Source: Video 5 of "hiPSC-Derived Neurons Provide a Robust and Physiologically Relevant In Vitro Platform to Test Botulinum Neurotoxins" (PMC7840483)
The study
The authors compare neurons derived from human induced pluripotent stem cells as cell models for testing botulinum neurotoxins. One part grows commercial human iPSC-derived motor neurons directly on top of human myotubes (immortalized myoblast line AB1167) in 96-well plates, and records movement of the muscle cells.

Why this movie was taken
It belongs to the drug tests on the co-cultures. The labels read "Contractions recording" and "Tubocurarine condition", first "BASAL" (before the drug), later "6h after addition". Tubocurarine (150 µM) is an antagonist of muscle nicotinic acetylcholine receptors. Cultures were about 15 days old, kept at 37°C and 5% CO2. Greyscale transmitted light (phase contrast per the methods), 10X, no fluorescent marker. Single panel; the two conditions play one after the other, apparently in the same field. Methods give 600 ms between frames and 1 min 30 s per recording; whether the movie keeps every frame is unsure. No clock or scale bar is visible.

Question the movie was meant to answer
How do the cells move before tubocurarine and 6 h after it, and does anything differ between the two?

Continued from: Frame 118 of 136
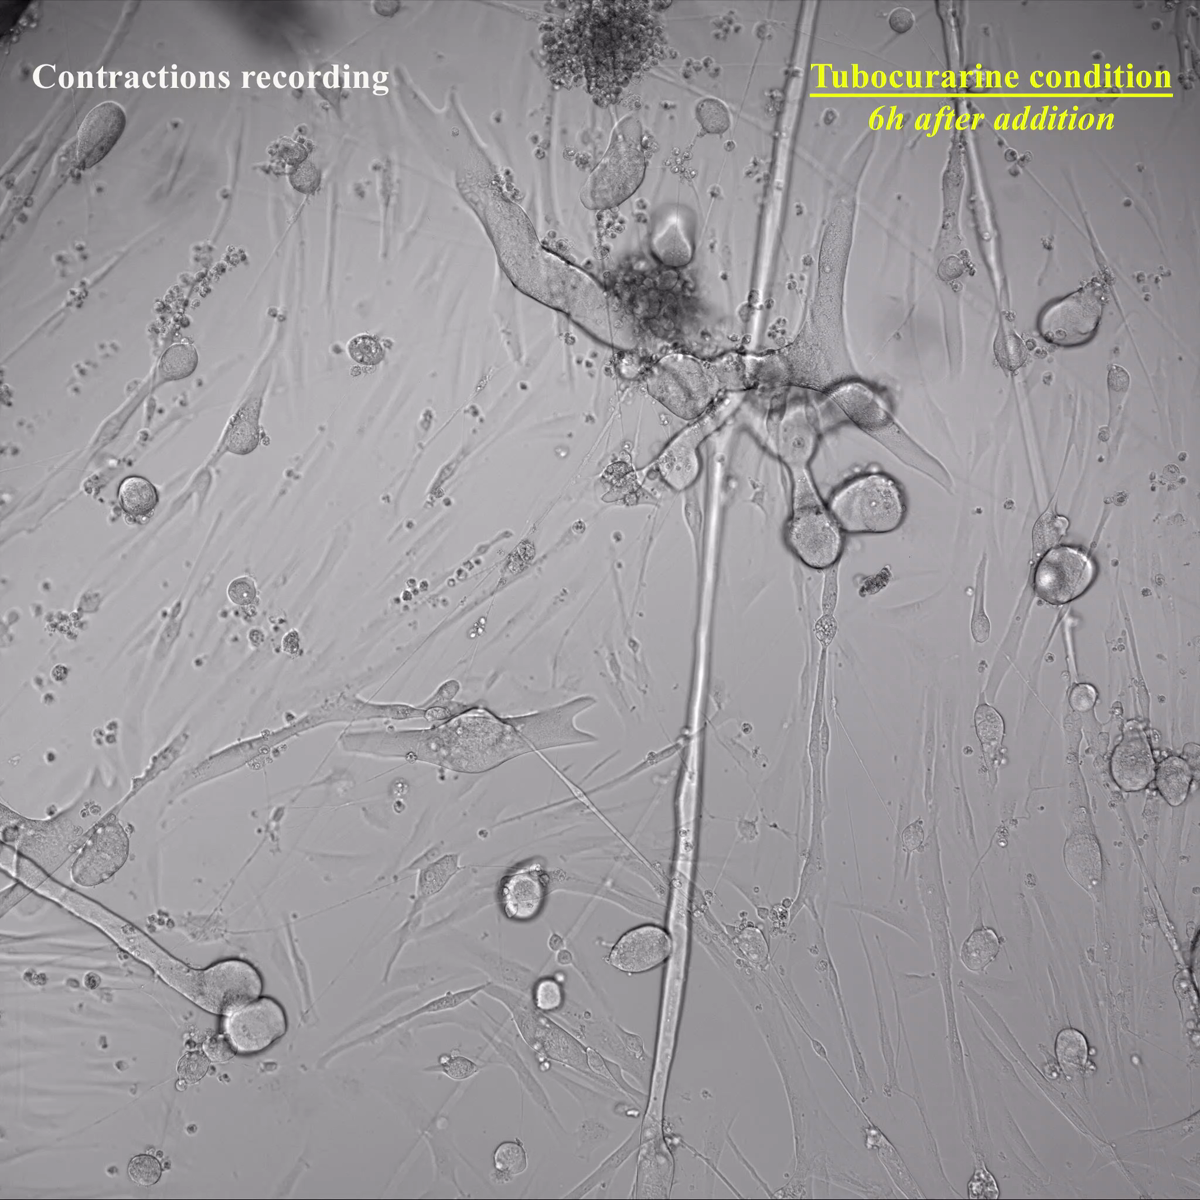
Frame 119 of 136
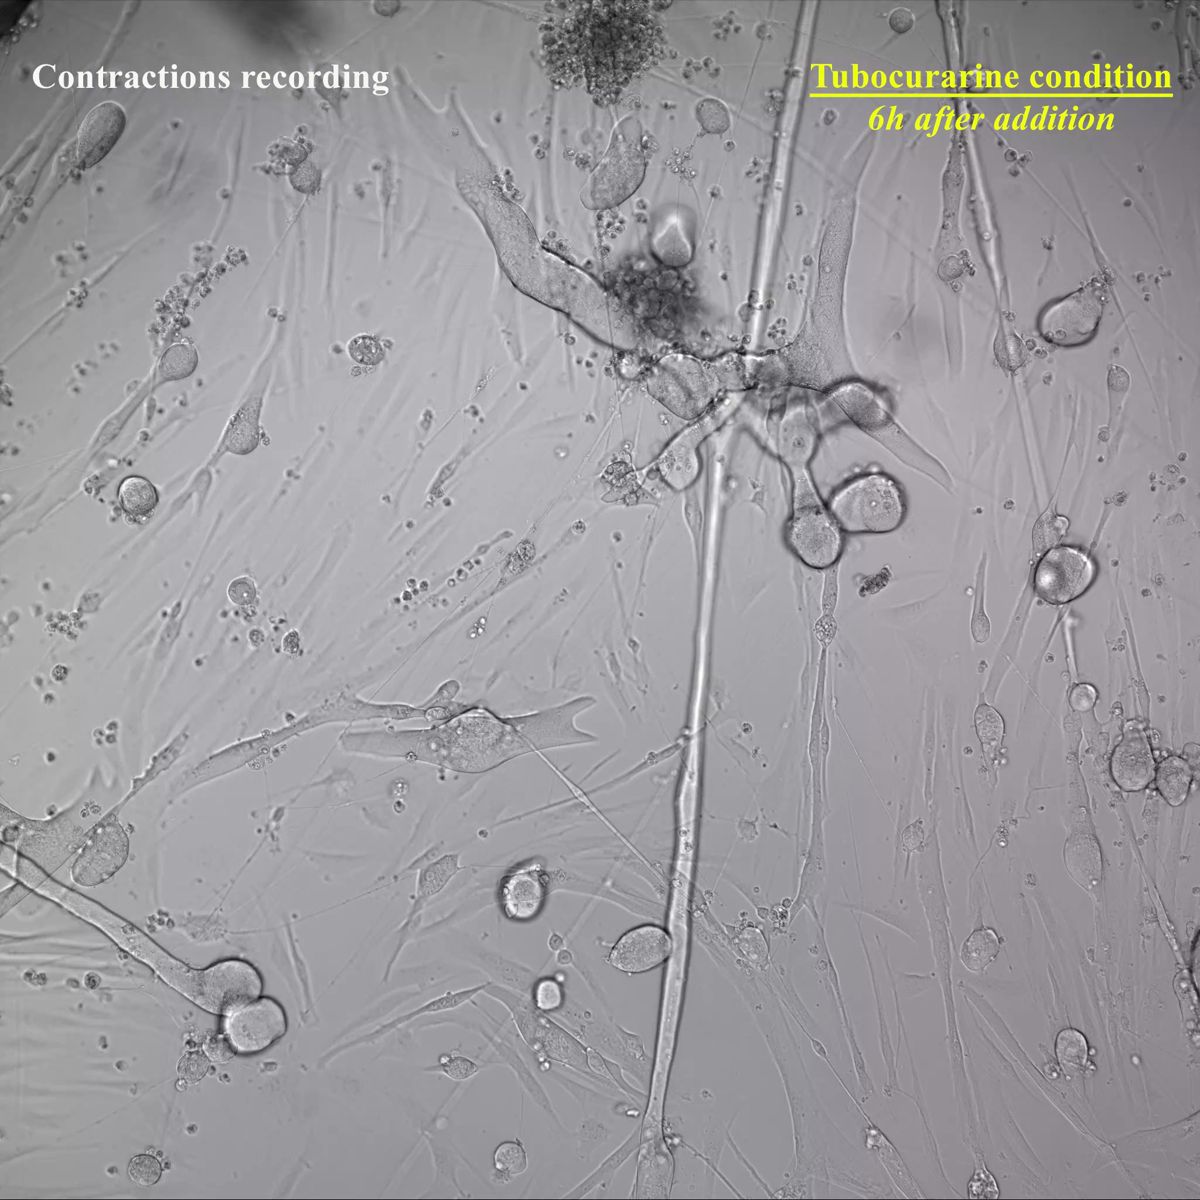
The muscle stays at rest across this single step in tubocurarine. The shortened thick myotube keeps its length, and its two terminal bulbs stay pressed together at the same angle. This end has lost its anchor, so even a modest shortening of the shaft should have drawn the bulbs back. The broad flat cells beside it, one of which was tugged by the oblique branch during baseline contractions, and the fine processes linking them, some probably neurites, also hold their places, as do the hub and the taut central myotube. A slight change in shading and crispness across the field comes without displacement of any cell, so it is a recording effect and not a contraction.

One step cannot exclude a twitch that relaxed between the two moments. The quiet remains compatible with nicotinic block.

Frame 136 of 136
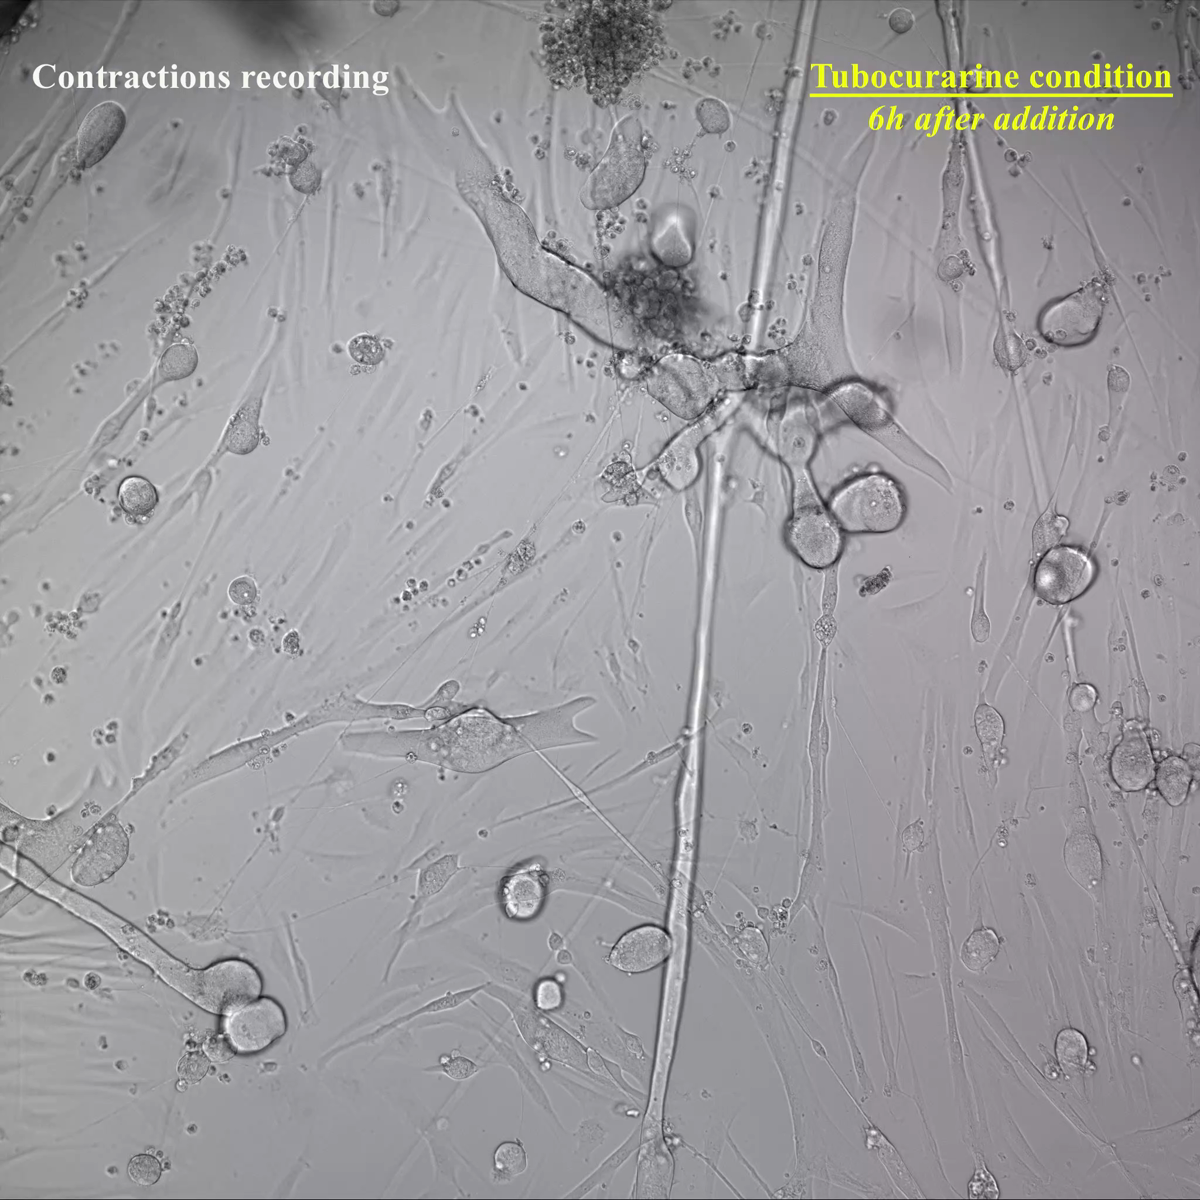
The muscle stays at rest in tubocurarine to the end of the recording. The hub and its free lobes, the taut central myotube and the paired bulbs of the shortened myotube all hold their positions, as do the teardrop-shaped cells and the small cell cluster tethered beside the hub. No further anchor gives way, so the retraction of the unfilmed hours has stopped or continues too slowly to see over seconds.

The treated recording spans 67 frames, about 40 s at 600 ms spacing and longer if frames were dropped, without one contraction; 69 baseline frames held seven. Nicotinic block predicts this loss. An untreated co-culture from the same study was still contracting six hours later, so time in culture alone need not silence the muscle. The remaining doubt is the myotube retraction, which removed the oblique branch and could have weakened the contracting group, although the central myotube that used to move is still in place. Recovery after washout, or direct muscle stimulation, would separate receptor block from muscle unable to contract.

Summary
In this human neuromuscular co-culture, motor neurons should release acetylcholine onto nicotinic receptors, and the resulting depolarisation and calcium release should shorten the myotubes. Tubocurarine blocks those receptors. Before the drug (frames 1–69, about 41 s if every 600 ms frame was kept), the myotubes joined at the hub contract together seven times, peaking at frames 2, 7, 12, 19, 29, 49 and 55. The oblique branch is drawn toward the hub, and the central myotube swings by roughly an eighth of its thickness. The first contractions are brief and about 3 s apart; those at frames 29 and 49 are progressively slower and follow longer rests, and the last is fast again. The separate thick myotube does not take part.

Six unfilmed hours separate frames 69 and 70. Over that gap the oblique branch becomes a stump, the forked branch draws into rounded lobes, and the separate thick myotube shortens to two bulbs. The long central myotube keeps its span. In tubocurarine (frames 70–136, about 40 s on the same assumption), no contraction occurs and no renewed retraction is evident.

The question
Yes, for this field. The network contracts repeatedly before tubocurarine (seven times in frames 1–69) and not at all six hours after it (frames 70–136). The treated quiet is more than three times the longest interval between baseline contractions (frames 29 to 49). The central myotube, which moved with each baseline contraction, is still present and still. An untreated co-culture from the same study was still contracting after six hours, and a culture of myotubes alone showed no contraction. In the same kind of co-culture, tubocurarine and tetrodotoxin stopped contraction (PMC8647380). Nicotinic block is therefore the best explanation, though the movie does not show it directly: the retraction between recordings may have removed part of the contracting group, and twitches shorter than one frame could be missed. Washout or direct muscle stimulation would settle this.

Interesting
1. Baseline contractions change in duration, from about one frame at half height to about 4 s, while reaching a similar size. The change is clear, because loose particles move at a constant rate throughout, so it is not a change of playback speed. The cause is a guess: longer bursts of nerve firing or slower calcium release and uptake. Calcium imaging of neuron and myotube together would test it.

2. The hub is displaced after six hours away from the lost oblique branch, in the general direction in which contractions drew that branch. The network may have settled at a new force balance. I am moderately sure of the shift, less so of the mechanism, because several branches changed. Laser-cutting one branch and measuring hub recoil would test it.

3. Swollen bodies already sit on myotubes before the drug, and similar bulbs cap the retracted ends later. The untreated co-culture also has rounded-up cells and a rearranged network after six hours. Detachment is therefore probably ongoing in these 15-day cultures and not specific to the drug, although one field each cannot show whether the drug changes its rate. Filming several treated and untreated wells through the six hours, with a viability dye, would show when anchors fail and whether retracted myotubes survive.

